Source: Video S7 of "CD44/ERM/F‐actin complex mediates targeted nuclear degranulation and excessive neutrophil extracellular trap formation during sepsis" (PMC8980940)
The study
The authors purify neutrophils from human blood, activate them with PMA (a chemical commonly used to trigger release of neutrophil extracellular traps, NETs), and ask how granule enzymes, the actin cytoskeleton and the nucleus behave before NETs form.

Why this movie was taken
It is the actin-drug condition in a set of live confocal movies that also includes PMA alone and unstimulated cells. Neutrophils were preincubated for 5 min with cytochalasin B (CytB), which blocks actin polymerisation, and PMA was then added. Blue is the nucleus (DAPI), red is F-actin, green is the cell membrane. Single panel. Images were taken every 20 s for 30 min; the file repeats frames (451 frames, about 77 distinct). No clock or scale bar is visible in the frames supplied. Doses are not given for this movie; related experiments used 100 nM CytB and 100 nM PMA.

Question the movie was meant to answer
With CytB present, what happens to the nucleus, F-actin and cell membrane after PMA is added, if anything?

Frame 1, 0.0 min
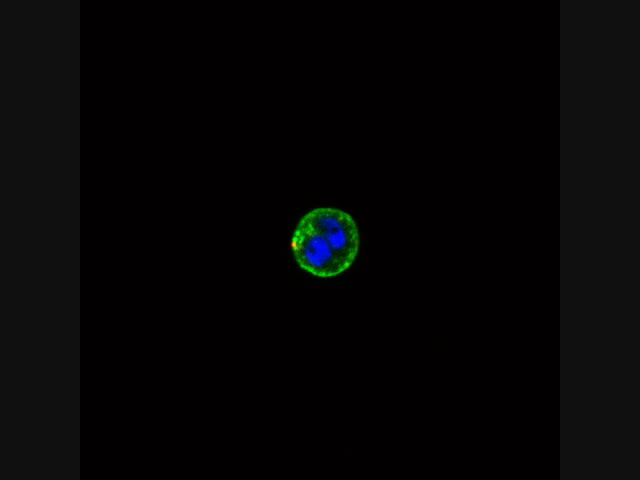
This is a single human neutrophil, a short-lived white cell whose lobed nucleus holds compact chromatin and whose cytoplasm is packed with protease-bearing granules. Normally a cortical F-actin meshwork under the membrane gives it shape, drives spreading and crawling, and restrains granule traffic. In other work, PMA activates protein kinase C and the NADPH oxidase; granule elastase then reaches the nucleus, histones are cleaved or citrullinated, chromatin swells, and eventually the membrane ruptures to release a NET, usually over hours. Thirty minutes should therefore capture mainly early steps. Cytochalasin B caps the growing ends of filaments, so the movie asks which of these steps need actin to keep assembling.

At the start the cell is intact and unpolarised: the membrane label closes into a smooth, nearly round outline, with no lamellipodium or uropod. Two separate, sharply bounded nuclear lobes lie in this optical section, so the chromatin is still condensed and segmented. F-actin shows as one small focus at the cell edge, beside clustered membrane-labelled material that is probably vesicles or folded membrane. A continuous actin cortex is not detectable, which fits cytochalasin collapsing filaments into a remnant, though weak labelling could look the same.

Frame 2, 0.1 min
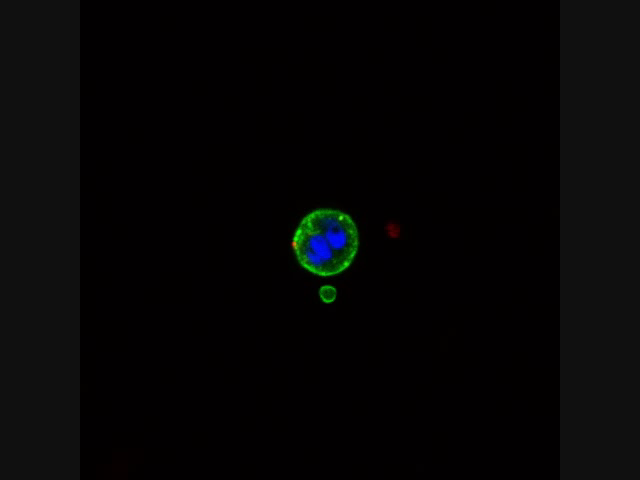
The neutrophil has not visibly responded yet. It stays round and unpolarised with a closed membrane, its F-actin is still confined to the single edge focus, and its chromatin remains condensed in sharply bounded lobes. One lobe now shows a cleft, and a bright membrane-labelled punctum sits near the other. Both changes probably reflect a slight shift in the cell or focal plane, with vesicles moving through the section, rather than chromatin remodelling.

What is new lies outside the cell: a small, DAPI-negative, membrane-bounded body about a quarter of the neutrophil's diameter, and a faint F-actin-positive body farther away. Both appear already separate, and no bud or neck was seen on the neutrophil, so shedding is not shown. The first is platelet-sized and could be a contaminating platelet or a membrane vesicle from another cell; the second could be a platelet or cell fragment. Both probably drifted into the optical section.

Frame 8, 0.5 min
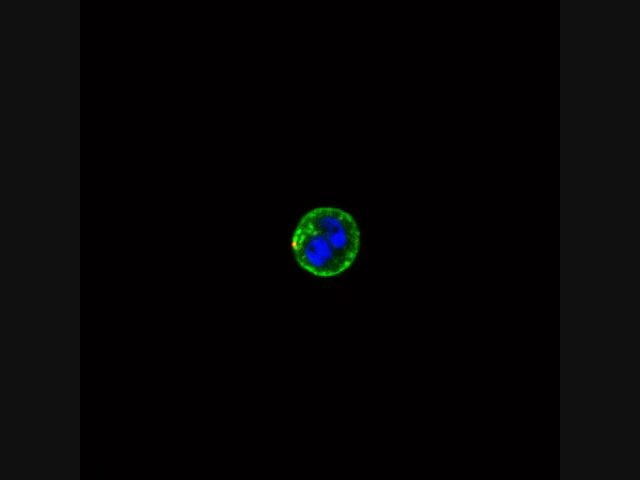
The neutrophil is still essentially resting in form. It keeps a closed, round membrane with no protrusion or bleb, and its chromatin remains in two compact, well-bounded lobes. The lobes have slightly changed outline, and the cleft in one now looks like a small DAPI-poor pocket, matching the one in its neighbour. A folded nucleus that shifts or turns a little through the section would look like this, so it is not evidence of chromatin swelling.

Membrane-labelled puncta are more numerous in the cytoplasm between the F-actin focus and the nucleus, while the bright punctum near the other lobe has gone. These are probably endosomes or other vesicles moving through the section; the label cannot identify them as granules. The F-actin focus stays at the same edge site and now overlaps membrane signal, with no cortical ring re-forming.

Both outside bodies have disappeared without visibly joining the cell, which supports unattached particles drifting through the section.

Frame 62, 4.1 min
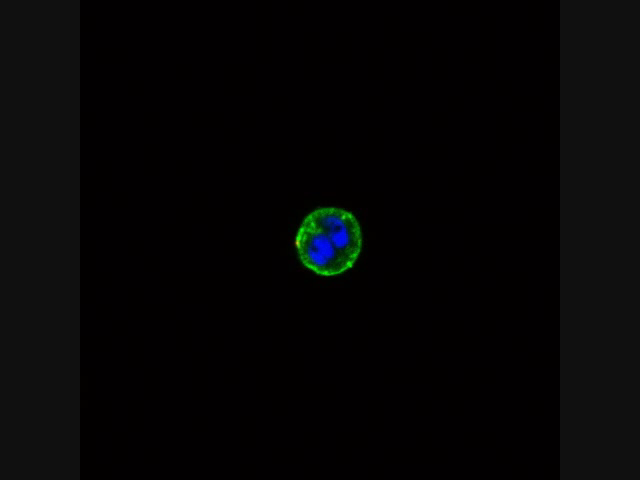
The neutrophil holds its resting architecture through about four minutes. Its membrane stays closed and nearly round, with no ruffle, bleb or crawling, and both nuclear lobes remain compact. Each lobe keeps its DAPI-poor pocket, so these are probably stable folds or regions of low DNA content rather than signs of decondensation. In other work about half of PMA-treated neutrophils change shape within 30 s, whereas nuclear swelling follows later, after spreading (PMC10418979). The missing shape change is therefore more suggestive of a drug effect than the still nucleus is.

F-actin stays confined to the same edge focus, which fluctuates but has dimmed by roughly half when matching nuclear views are compared. No cortical ring or protrusion forms. This fits filaments being lost while new assembly is blocked, although bleaching could contribute and the label may miss sparse filaments.

The membrane-labelled puncta keep changing. One near the upper lobe has reappeared, so its earlier absence was probably movement out of the section, and another has become more distinct at the cell edge opposite the F-actin focus. It could be a vesicle at the membrane or a small membrane fold; fusion or granule release is not shown.

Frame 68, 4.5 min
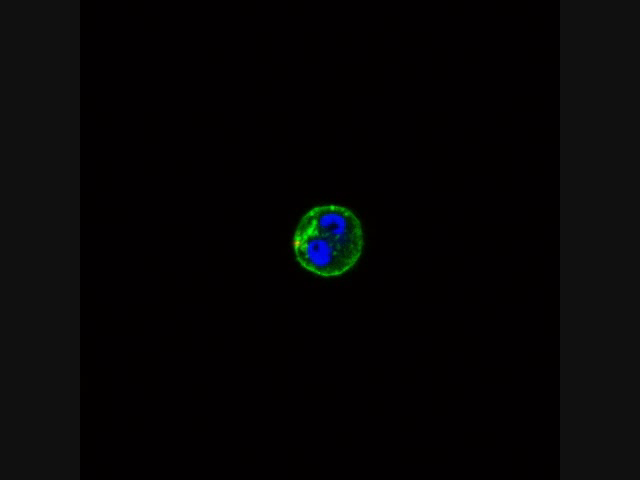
The neutrophil's nucleus is now arranged differently in the section, with its chromatin still condensed. The lobes lie farther apart, and the upper one forms a C around a DAPI-poor hollow that opens toward the cell centre. That hollow now looks like the inside of a curved lobe, so a fold explains the upper pocket better than a DNA-poor region; the lower lobe's pocket stays enclosed. Both lobes remain sharply bounded, so this is not swelling.

The cell outline is also slightly larger, and a faint DAPI haze appears beside the upper lobe, perhaps an out-of-focus segment. A change in focal depth or a small turn of the cell would explain all of this within seconds, though lobe movement inside the cell is possible.

Membrane-labelled material now forms a denser band from near the F-actin focus toward the nucleus, and fine puncta occupy the gap between lobes, probably endosomal or Golgi membranes. F-actin remains a single edge focus, with no ring or protrusion.

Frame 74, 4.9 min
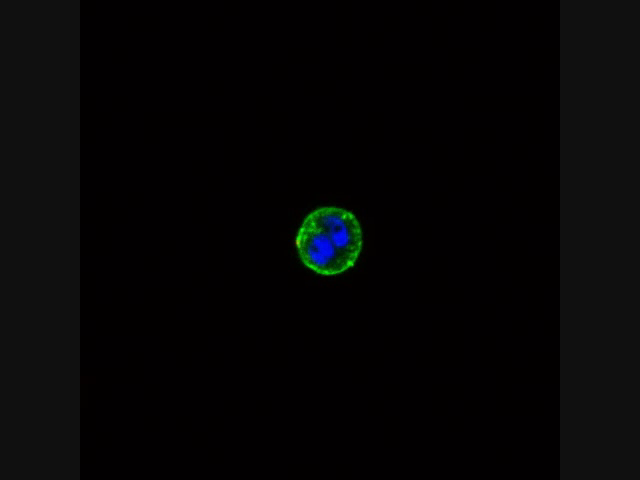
The neutrophil's nucleus returns to close-set lobes within about 20 seconds, along with a slightly smaller cell outline and a membrane punctum at the edge opposite the F-actin focus, all as seen before 4.5 min. Such a joint reversal argues that the wider spacing was a different optical section through the same folded nucleus, more than lobe movement inside the cell. The upper lobe's hollow is enclosed again, as expected if a curved lobe is cut at another height. Its upper arm is dimmer and blurred, probably because it lies partly out of section; chromatin swelling would be expected to persist and spread, and the rest of the lobe remains compact.

The dense membrane-labelled band near the F-actin focus now looks looser and more scattered, which the same shift could explain without vesicle dispersal. F-actin is still only the edge focus, somewhat fainter, and the membrane stays closed and round. No PMA response is evident yet.

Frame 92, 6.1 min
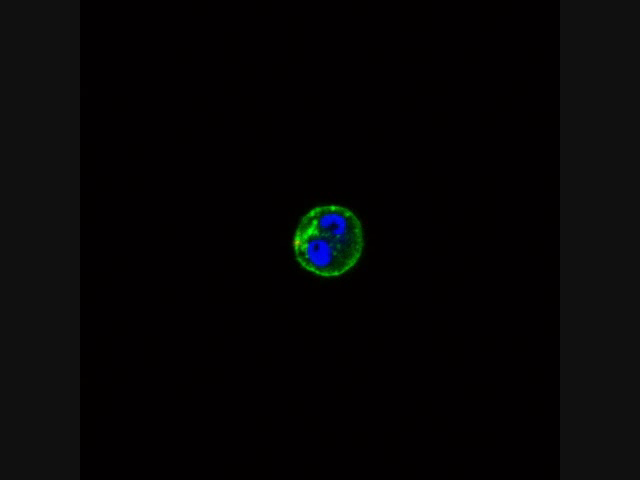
The neutrophil still shows no PMA response at about six minutes; what changes is the level at which its folded nucleus is being cut. The close-set lobes persist until just before 6.1 min, then the widely spaced arrangement of 4.5 min returns, with the C-shaped upper lobe, faint DAPI haze beside it and slightly larger outline. This recurrence strengthens the optical-section explanation, because chromatin decondensation would not be expected to alternate between the same two forms. Both lobes are sharply bounded and evenly bright, so the chromatin remains condensed. The lower lobe's pocket appears in both views, suggesting a fold or channel with some depth.

The dense membrane-labelled band near the F-actin focus also returns, so its looser look at 4.9 min was probably not vesicle dispersal. It is more likely a stable endosomal or Golgi-like cluster at this level. F-actin remains at the same edge site in both views, with no cortical ring, and the membrane stays closed without ruffles or blebs.

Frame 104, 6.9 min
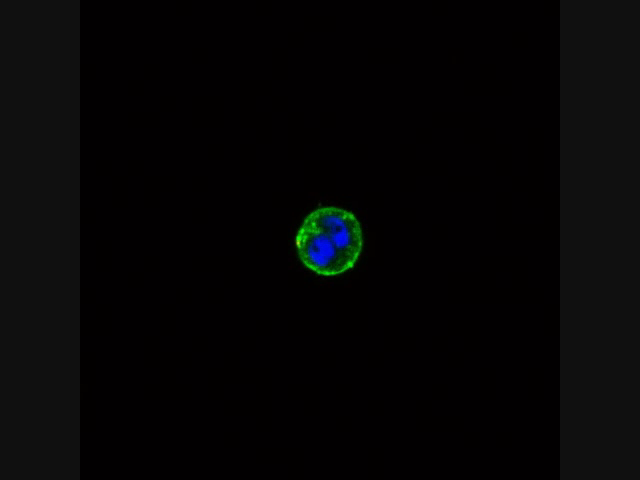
The neutrophil remains unresponsive at about seven minutes, with condensed chromatin and a closed, round membrane. The widely spaced nuclear view lasts until just before 6.9 min, then the close-set view returns, along with the smaller outline and the membrane punctum at the edge opposite the F-actin focus. The bright end of the upper lobe now lies about where the faint DAPI haze was, so that haze was probably the same nuclear segment just out of section, rather than DNA leaking into the cytoplasm. The lower lobe looks broader with softer edges, but both lobes keep their DAPI-poor pockets. A tilted surface of a folded lobe would look this way, and early swelling would need to persist when the other view comes back.

F-actin brightens briefly near 6.5 min and dims again at the same edge site, with no sign of spreading assembly. The membrane-labelled cluster beside it again looks looser, as in the earlier close-set view. A faint membrane-labelled speck stands just outside the upper cell edge, perhaps a small fold or an adhering vesicle.

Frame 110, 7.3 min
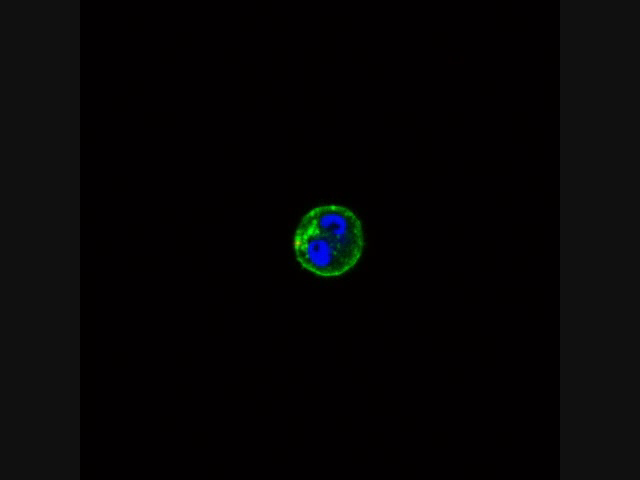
The neutrophil's chromatin is still condensed at 7.3 min, so the broader, softer lower lobe at 6.9 min was not the start of swelling. The widely spaced nuclear view is back, and in it that lobe is compact and sharp-edged again with its pocket intact, while the upper lobe again forms a C. Faint DAPI signal extends from the C's lower arm, about where the lobe's bright end lay before, which supports one curved lobe passing through different depths.

The dense membrane-labelled cluster between the F-actin focus and the nucleus also returns, with fine puncta between the lobes, so these membranes probably keep their places rather than dispersing and regathering. The edge punctum opposite the F-actin focus is missing again, as expected if it belongs to the other level.

F-actin remains one small focus at the same site, slightly more diffuse but within its earlier fluctuation. With no cortical ring, ruffle or bleb, the cell shows no visible PMA response yet.

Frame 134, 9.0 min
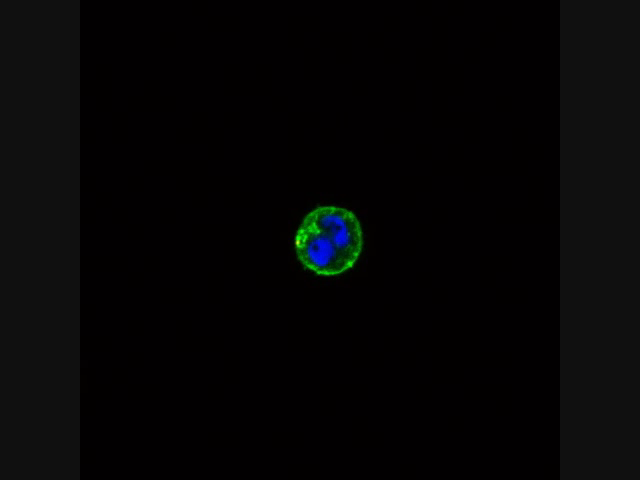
The neutrophil still shows no lasting PMA response at nine minutes. The close-set nuclear view appears by 7.9 min, gives way to the widely spaced one at 8.7 min, and is back at 9.0 min. Across these reversals the chromatin stays in compact lobes and the lower lobe keeps its pocket, so the softer edges now seen are best explained by sectioning sloped nuclear surfaces rather than by progressive swelling. The upper lobe's limb now reaches toward its neighbour, with faint DAPI signal between them. This could be part of the narrow bridge that normally joins neutrophil lobes, or out-of-focus chromatin.

Beside the F-actin focus, the membrane-labelled cluster resolves into small ring-like profiles around dark centres, probably endosomes or other vesicles. The denser cluster returned at 8.7 min, so this is not evidence of new vacuoles forming. The edge punctum opposite the focus again appears only in the close-set view.

F-actin looks brighter and more compact at the same site, but this fluctuates between views and no cortical ring or ruffle forms.

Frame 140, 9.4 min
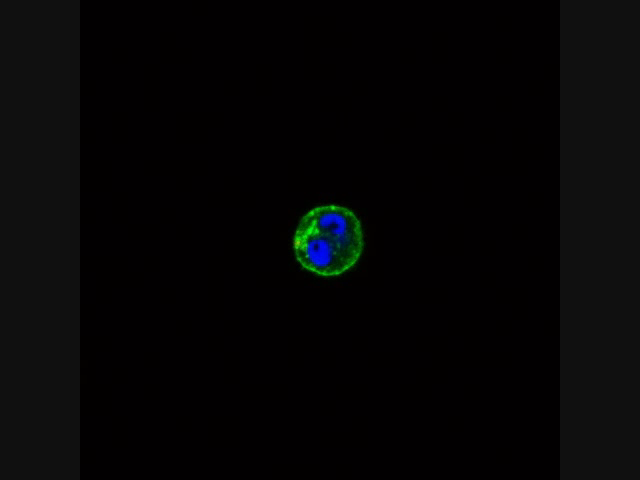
The neutrophil keeps its chromatin condensed at 9.4 min, and the soft lobe edges of 9.0 min did not persist. The widely spaced nuclear view is back, with a sharply bounded C-shaped upper lobe and a compact lower lobe that keeps its pocket. PMA-driven decondensation would be expected to blur the lobes progressively, so this again points to a change of section level through a stable, folded nucleus. Faint DAPI trails from the C's lower arm, where the upper lobe's limb lay at 9.0 min, so it is probably that limb out of section. A bridge to the lower lobe is not resolved.

The ring-like membrane profiles again appear as a dense band toward the nucleus, with fine puncta between the lobes, which argues against lasting vacuole formation. F-actin is dimmer and more diffuse at the same edge site. Since it has no cortical ring to join, this could be a small remnant partly leaving the section rather than filament disassembly. The membrane stays closed, without ruffles or blebs.

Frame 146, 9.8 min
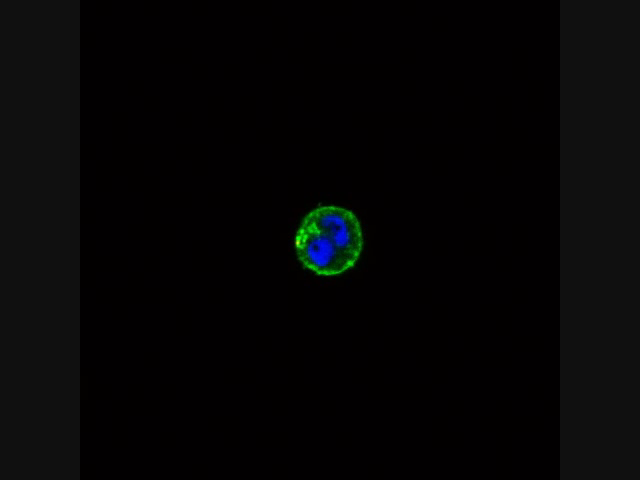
The neutrophil still shows no lasting PMA response at 9.8 min; its stable, folded nucleus is again cut at the close-set level. The upper lobe's limb is bright where faint DAPI trailed at 9.4 min, while its opposite arm has dimmed. This supports one curved lobe crossing the section, with DNA neither spreading nor being lost. Both lobes stay compact, and the lower one keeps its pocket.

F-actin is brighter and more compact at the same edge site than at 9.4 min, though still well below its level at the start. With no ring or ruffle, the recovery is more likely the remnant re-entering the section than new assembly, within a slower overall loss. The ring-like membrane profiles and the punctum at the opposite edge also return, as in earlier close-set views.

The faint membrane-labelled speck is again just outside the upper cell edge, where it has appeared in close-set views since 6.9 min. Its return at the same site fits a small membrane fold or an adhering vesicle that leaves the section in the other view; budding or release is not shown.

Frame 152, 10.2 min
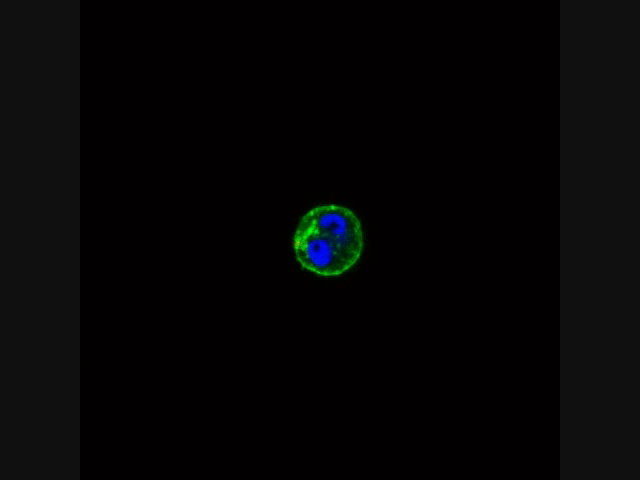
The neutrophil shows no lasting PMA response at just over ten minutes: its nucleus is back in the widely spaced view, with the chromatin condensed. The upper lobe is a sharply bounded C again, with faint DAPI trailing where its bright limb lay at 9.8 min, and the lower lobe is compact around the same pocket. Chromatin loosened by histone cleavage or citrullination should not regain such crisp edges within seconds, so decondensation is not detectable yet.

F-actin is again a dim, diffuse spot at the same edge site, as in earlier views at this level, with no cortical ring. The membrane-labelled profiles merge into the dense band, and fine puncta occupy the space between the lobes.

The speck outside the upper edge is gone, as in earlier widely spaced views, so it has probably left the section rather than been shed or reabsorbed. Bright puncta within the membrane nearby could be small folds or vesicles at this level. The membrane remains closed and the cell round.

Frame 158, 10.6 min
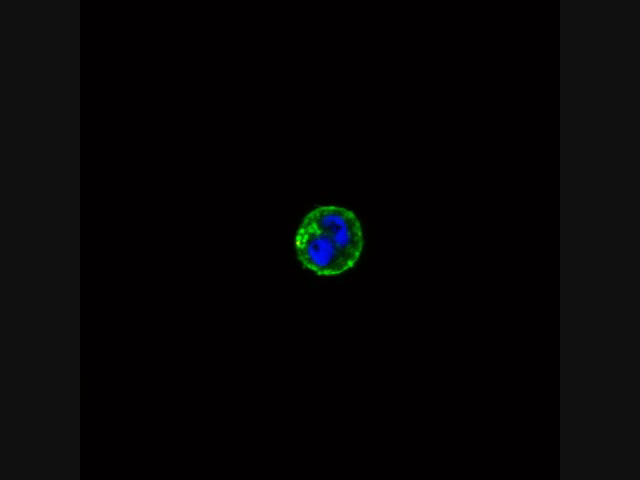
The neutrophil still shows no lasting PMA response at 10.6 min; the section has returned to the close-set view of the same folded, condensed nucleus. The upper lobe's limb is bright where faint DAPI trailed at 10.2 min, and its opposite arm has dimmed. The lower lobe again looks broader and softer on the side facing its neighbour, but it keeps its pocket. It had the same look in earlier views at this level, so progressive chromatin swelling is not supported.

The ring-like membrane profiles, the compact F-actin focus and the punctum at the opposite edge have all returned together. Their linked reappearance fits stable structures better than new vacuoles or actin assembly.

A faint membrane-labelled wisp is also back at the upper edge, at the site where the speck has come and go with this view since 6.9 min. This recurrence makes a small persistent surface fold or adhering vesicle more likely than a released one. The membrane remains closed, without ruffles or blebs.

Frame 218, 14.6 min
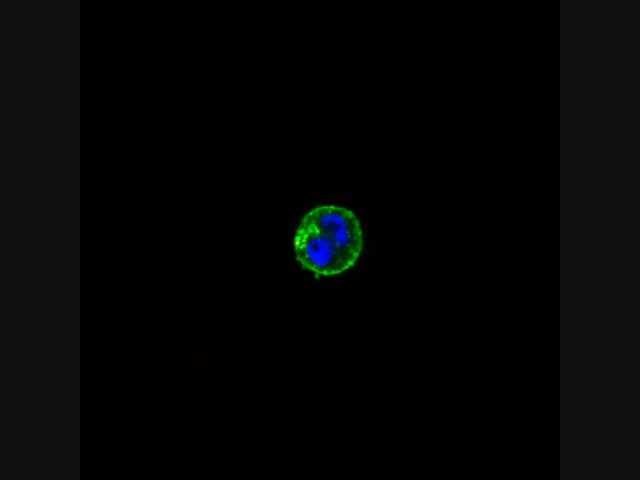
The neutrophil now shows its clearest lasting surface change so far, a small membrane-labelled projection at the lower edge. It begins as a nub on a slightly thickened patch of membrane at about 11.9 min, stands out as a knob by 12.6 min, and at 14.6 min looks like a short stalk still attached to the cell. Closely similar nuclear views at 9.8 and 10.6 min lacked it, so a change of section level alone explains its appearance poorly.

No F-actin is detectable in it, so it is probably a membrane tubule or small bleb rather than an actin-driven protrusion. A cortex weakened by cytochalasin could let membrane extend this way. In other work, cytochalasin D-treated neutrophils form thin tubular extensions even without a stimulus (PMC5504967), so PMA may not be needed, although PMA-driven membrane traffic could contribute. An adhering vesicle is not excluded, and shedding is not shown.

The chromatin remains condensed: the lower lobe keeps its pocket, and the upper lobe's more open C looks like an intermediate section level. F-actin is still only the edge focus.

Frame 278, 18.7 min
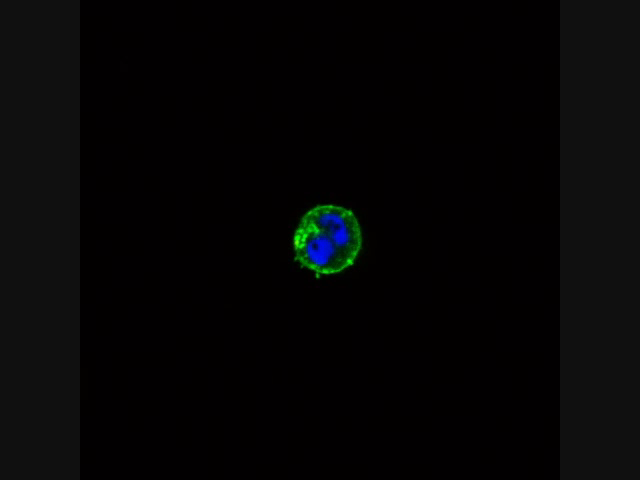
The neutrophil is making limited surface changes while its chromatin stays condensed, nearly 19 minutes in. The lower-edge projection persists as a small membrane-labelled knob, now with a dim gap or thin neck at its base. It could be a bleb or tubule tip whose neck lies partly out of section; pinching off is not shown, because the knob stays beside the same site. Small nubs along the neighbouring membrane are now more distinct, so this patch may be forming several folds or short tubules. None has detectable F-actin, which fits membrane deforming where the cortex is weak.

The projection fades at about 15.2 min as the nuclear view widens, disappears in the fully widely spaced view at 16.7 min, and returns with closer-set lobes. It therefore probably occupies only part of the cell's depth.

Both lobes remain compact, with the lower pocket intact. The F-actin focus is dimmer in every nuclear view than at the start, so section level alone does not explain the loss; filament loss and bleaching both could. No cortical ring forms.

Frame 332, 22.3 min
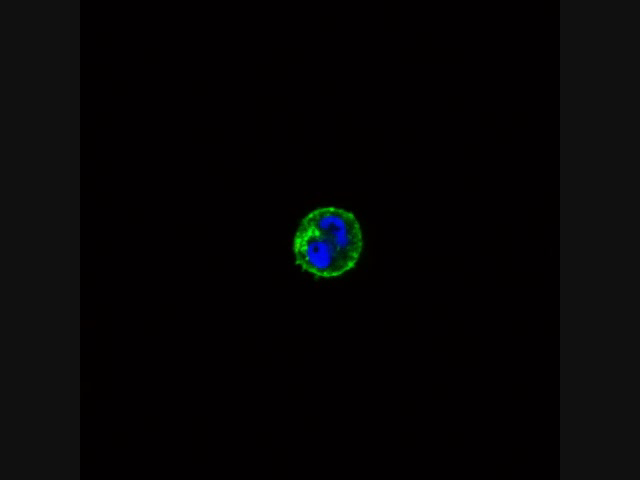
The neutrophil keeps its condensed, lobed nucleus past 22 minutes, while the small changes along its lower membrane persist. The knob stays beside the same site through 21.7 min, changing slightly in shape, and is only a dim stub at 22.3 min, when the lobes are cut farther apart again, though not as far as in the fully widely spaced view. It faded as the view widened before, so it has probably partly left the section rather than been shed or retracted. The neighbouring nubs remain in both views and now look like short, pointed projections. They are therefore better evidence of a real surface change than the knob, probably small folds or tubules with some depth. They show no detectable F-actin.

The F-actin focus itself can hardly be distinguished from the membrane signal. In earlier widely spaced views it was diffuse but still clearly present, so section depth alone explains its loss poorly. Gradual filament loss or bleaching is more likely. Both lobes are sharp-edged and the lower pocket is intact, so chromatin swelling is still not evident.

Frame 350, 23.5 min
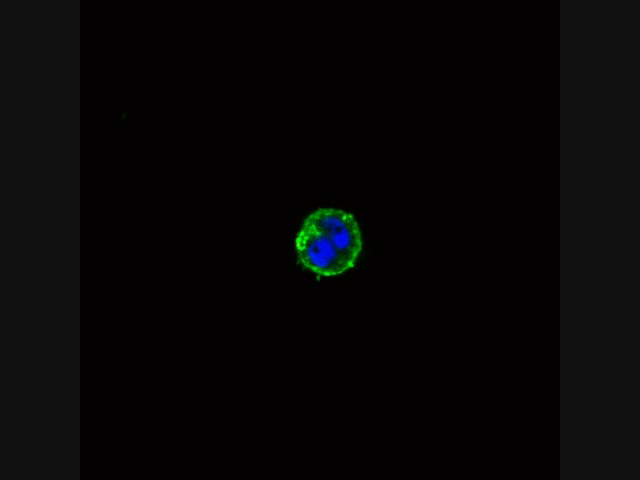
The neutrophil still holds its chromatin condensed at 23.5 min, and its lower-edge knob has survived the section change. The close-set nuclear view is back by 22.7 min and stays, with both lobes compact and their DAPI-poor pockets intact. The knob returns with it at the same site, confirming that it had left the section at 22.3 min rather than being shed or retracted. It still seems joined to the cell by a dim, narrow base, as a thin-necked bleb or tubule would be. The neighbouring nubs persist but look fainter and thinner, probably because they are cut at another height.

The ring-like membrane profiles are distinct again, and a faint trace of F-actin overlaps them at the original edge site. The focus was therefore not completely lost at 22.3 min, but it is much weaker than early on. In the study's unstimulated cell the same label marks a cortical ring that loses only about a quarter of its peak signal over a movie of similar length. If imaging was comparable, filament loss probably adds to bleaching here. No cortical ring or actin-rich protrusion has formed, so the visible response remains limited to small membrane deformations.

